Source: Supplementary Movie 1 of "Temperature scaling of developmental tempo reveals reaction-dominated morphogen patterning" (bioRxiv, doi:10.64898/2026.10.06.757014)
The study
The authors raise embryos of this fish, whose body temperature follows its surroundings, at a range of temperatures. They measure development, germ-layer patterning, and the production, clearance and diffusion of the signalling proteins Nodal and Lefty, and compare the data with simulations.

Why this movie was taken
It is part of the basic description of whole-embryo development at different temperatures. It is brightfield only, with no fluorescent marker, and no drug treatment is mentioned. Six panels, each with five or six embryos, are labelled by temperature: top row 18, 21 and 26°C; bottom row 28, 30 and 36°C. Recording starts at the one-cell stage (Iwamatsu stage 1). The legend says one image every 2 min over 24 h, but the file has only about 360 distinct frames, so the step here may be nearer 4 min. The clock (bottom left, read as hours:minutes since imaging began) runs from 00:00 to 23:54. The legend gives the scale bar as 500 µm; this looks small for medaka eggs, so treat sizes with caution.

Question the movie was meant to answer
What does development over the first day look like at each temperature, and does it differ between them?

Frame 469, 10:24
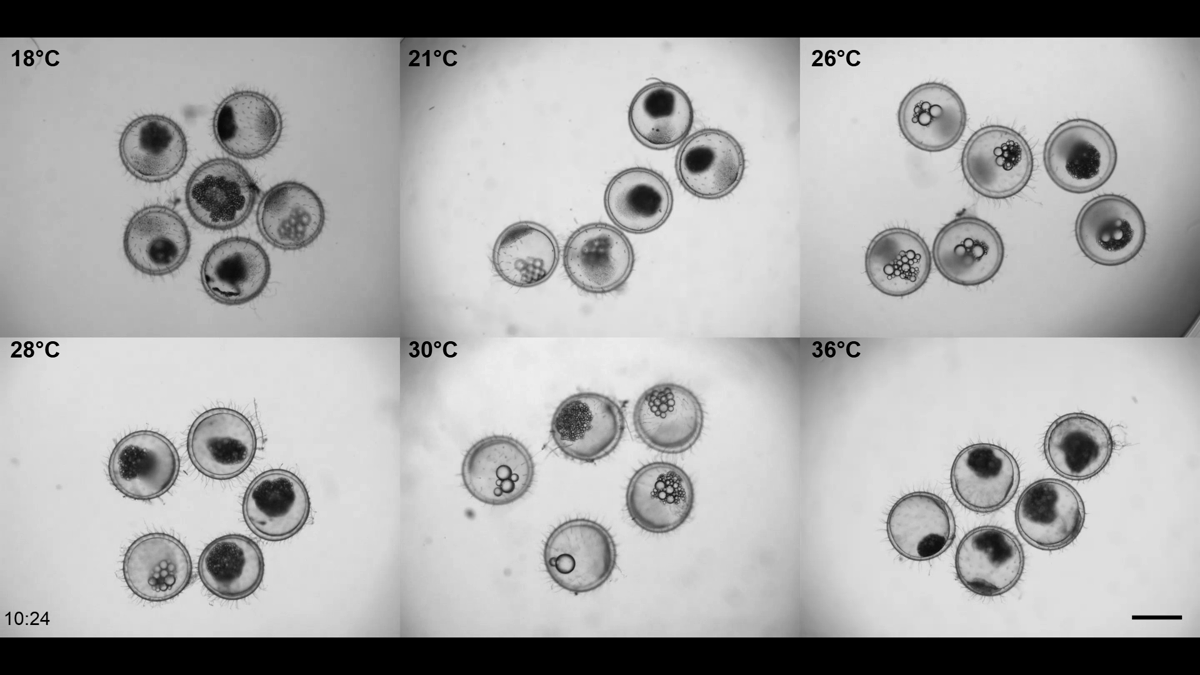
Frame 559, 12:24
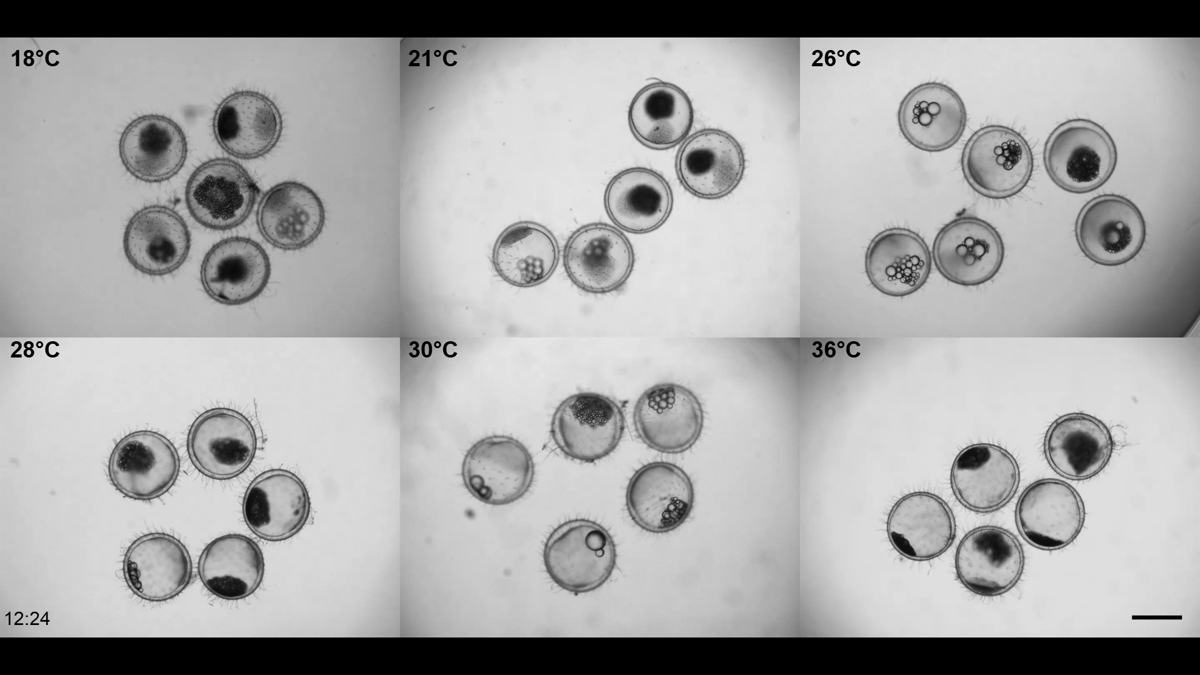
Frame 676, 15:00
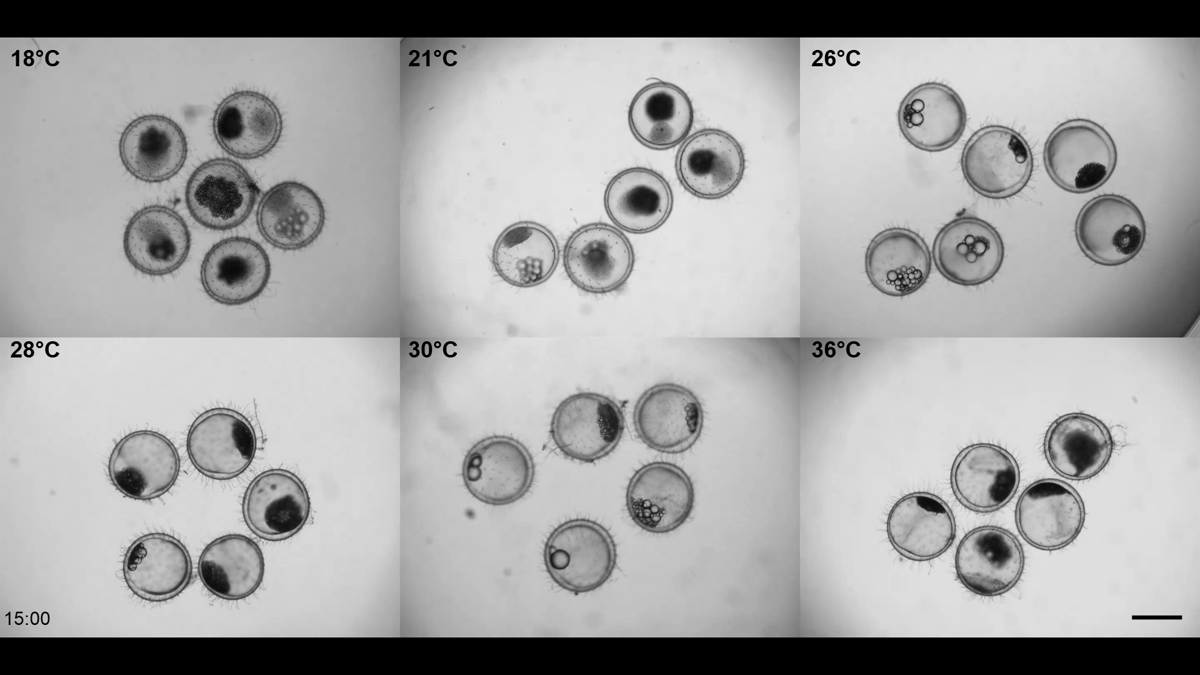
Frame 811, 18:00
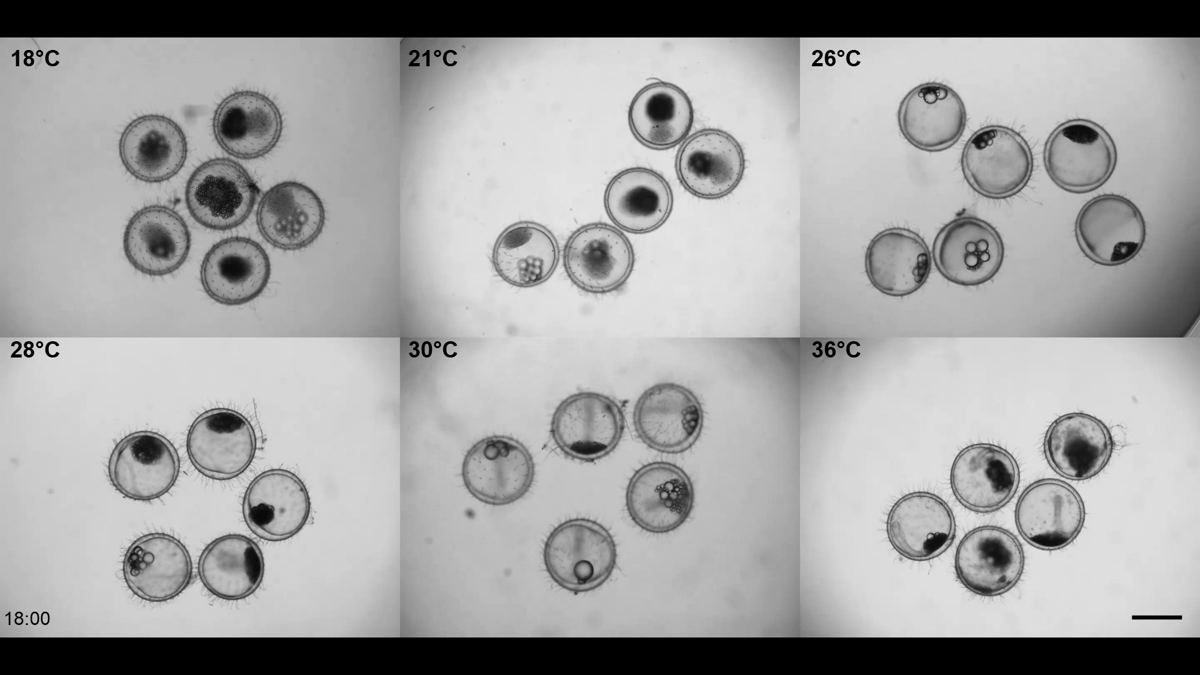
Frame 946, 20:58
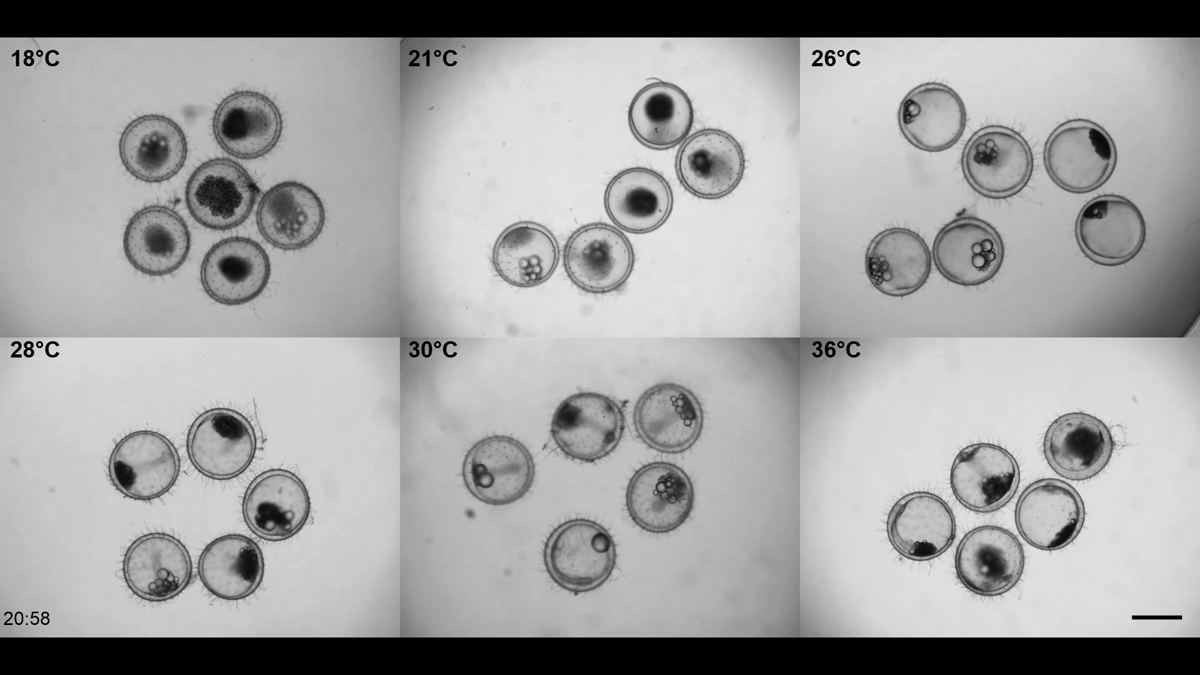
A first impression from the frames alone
Cold eggs cleave and pack oil, then hold a compact cap for many hours, possibly a disproportionately long blastula phase. Discs at 18 and 21°C still divide in the first 7 h, yet caps change little from roughly 10 h on. The first probable spreading at 21°C comes only near 20:00, against 10:00–12:00 at 26°C; 18°C caps stay compact to the end and never turn. The delay seems larger at the blastula-to-epiboly transition than during cleavage. It may be a slow transition rather than uniform slowing. Failure to proceed at 18°C is not excluded because the movie ends too early.

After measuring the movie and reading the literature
Cold medaka eggs wait long as compact caps
Medaka embryos kept at 18 or 21°C stay as a compact cap of cells for many hours. The same group published this in 2023, and in the four 21°C embryos measured here the wait is only 0 to 20% longer than their slower cell divisions predict.

Medaka eggs divide into a disc of cells, which rounds into a compact cap (the blastula) and then thins and spreads over the yolk. The first reader saw that at 18 and 21°C the cap stays compact for many hours, and suspected that this phase is stretched more than cleavage. Two limits come first: the 18°C case cannot be settled, because the movie stops about when spreading is due, and no nuclei are visible, so mechanism is untested.

The long compact phase is real. The movie has 360 distinct frames four minutes apart, with no repeats. Caps fade to 80% of peak darkness at 8.4-9.9 h at 28°C (3 eggs), 10.5-12.8 h at 26°C (4 eggs) and 20.2-22.8 h at 21°C (4 of 5 eggs), and in none of three 18°C eggs. All 16 eggs at 26, 28 and 30°C turn; none of 11 at 18 or 21°C does. The cold caps are not static: they thicken and shift relative to the oil.

Is the phase disproportionate? Dividing discs move rhythmically, with pooled periods of 1.14 h at 18°C, 1.00 h at 21°C and 0.45 h at 28°C. That this is the division cycle is inference. From 28 to 21°C division slows 2.2-fold (2.02-2.32) and thinning is 2.3-2.4 times later. Thinning therefore lags cleavage by about 7% (-4 to +20%). The three estimates are all slightly above zero, and so lean mildly towards the first reader, but a large selective delay at 21°C is unlikely. At 18°C proportional slowing predicts the same point at 23.3 h (22.4-28.1); none of three eggs had reached it at 23.9 h, which leans the same way but lies within error.

The source paper gives an independent check. Its tagged Nodal protein peaks at about 28 h at 18°C and 11 h at 28°C, a ratio of 2.6 against 2.5 for cleavage, on a straight Arrhenius line (two embryos at 18°C). Embryos at 18°C do reach gastrulation, so failure is very unlikely.

The finding is already in print. The same laboratory wrote in 2023 that medaka at the two coldest temperatures show a partial arrest, 'spending a disproportionately long timespan in blastula stages' (PMC10703695). The preprint takes its rates from that paper; keyword searches did not find it repeating the non-uniformity. A modest extra delay would reconcile both; so would similarity staging that exaggerates a plateau (inference).

Verdict: true and already published. What remains is how large the stretch is when time is counted in cell cycles; nuclear counts past 30 h would settle it.

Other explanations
1. Disproportionately long blastula with partial arrest, as published in 2023. For: an explicit statement, with n of 65 (18°C) and 32 (21°C) if these are the eggs of Supplementary Fig. 1a; the small excess above 1 here; 0 of 3 thinned 18°C caps. Against: an excess above 20% at 21°C is unlikely here (2-3% of resamples against 28°C, 4-6% against 26°C); straight line in Fig. 4f. A large excess at 21°C about 10%; a modest one (5-20%) about 45%, which overlaps the best explanation; at 18°C about 50%. Inference: similarity staging may exaggerate a plateau because blastulae look alike for hours.
2. Failure at 18°C: under 3%. Embryos in this study reach stage 13 at 18°C and their margin cells move; the 2023 paper shows survival at 18°C over 48 h.
3. Frozen or repeated frames: rejected.
4. Viewing angle: cap and oil drift into line with the view, so single times are uncertain by an hour or more. It does not explain thinning in the side-view 21°C egg, timed at 21.2-21.5 h with two windows; a third window nearer the egg edge gave 22.8 h.

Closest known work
PMC10703695 (Toulany et al. 2023, Nature Methods, same lab), opened: 'initial linear development followed by a partial arrest - at the two coldest temperatures analyzed, spending a disproportionately long timespan in blastula stages (Extended Data Fig. 4a,b)'. Same: species, lab, 2-min imaging over 24 h, coldest temperatures (18 and 21°C by the list in Supplementary Fig. 1a), and the finding almost word for word. Different: it stages by similarity to 28°C embryos; I compared division period with cap thinning. Its Extended Data figure could not be viewed. What is left as new: only the size of the effect in units of the embryo's own cycle, 0-20% at 21°C in 4 eggs.
PMC3131289 (medaka cleavage asynchrony) was found, not opened; its abstract does not treat temperature.

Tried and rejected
Automatic furrow timing in small disc windows: mixed with oil movement. Single-egg periodograms: many at noise level, especially at 26, 30 and 36°C, so eggs were pooled. Even pooled, the unrestricted search chose 1.22 h at 26°C and failed at 30°C; the 26°C period of 0.54 h comes from a restricted range. My first cap window in egg 21a lay on the egg edge and showed no fade; it was moved, and all windows were rerun at three sizes and three thresholds. That raised the 21/28 thinning ratio from 2.2 (one egg) to 2.3-2.4 (4 eggs), against my first reading of exact proportionality. Windows crossed by oil were dropped. Cap width in Movie 9 was not used for timing, as ages are not given.

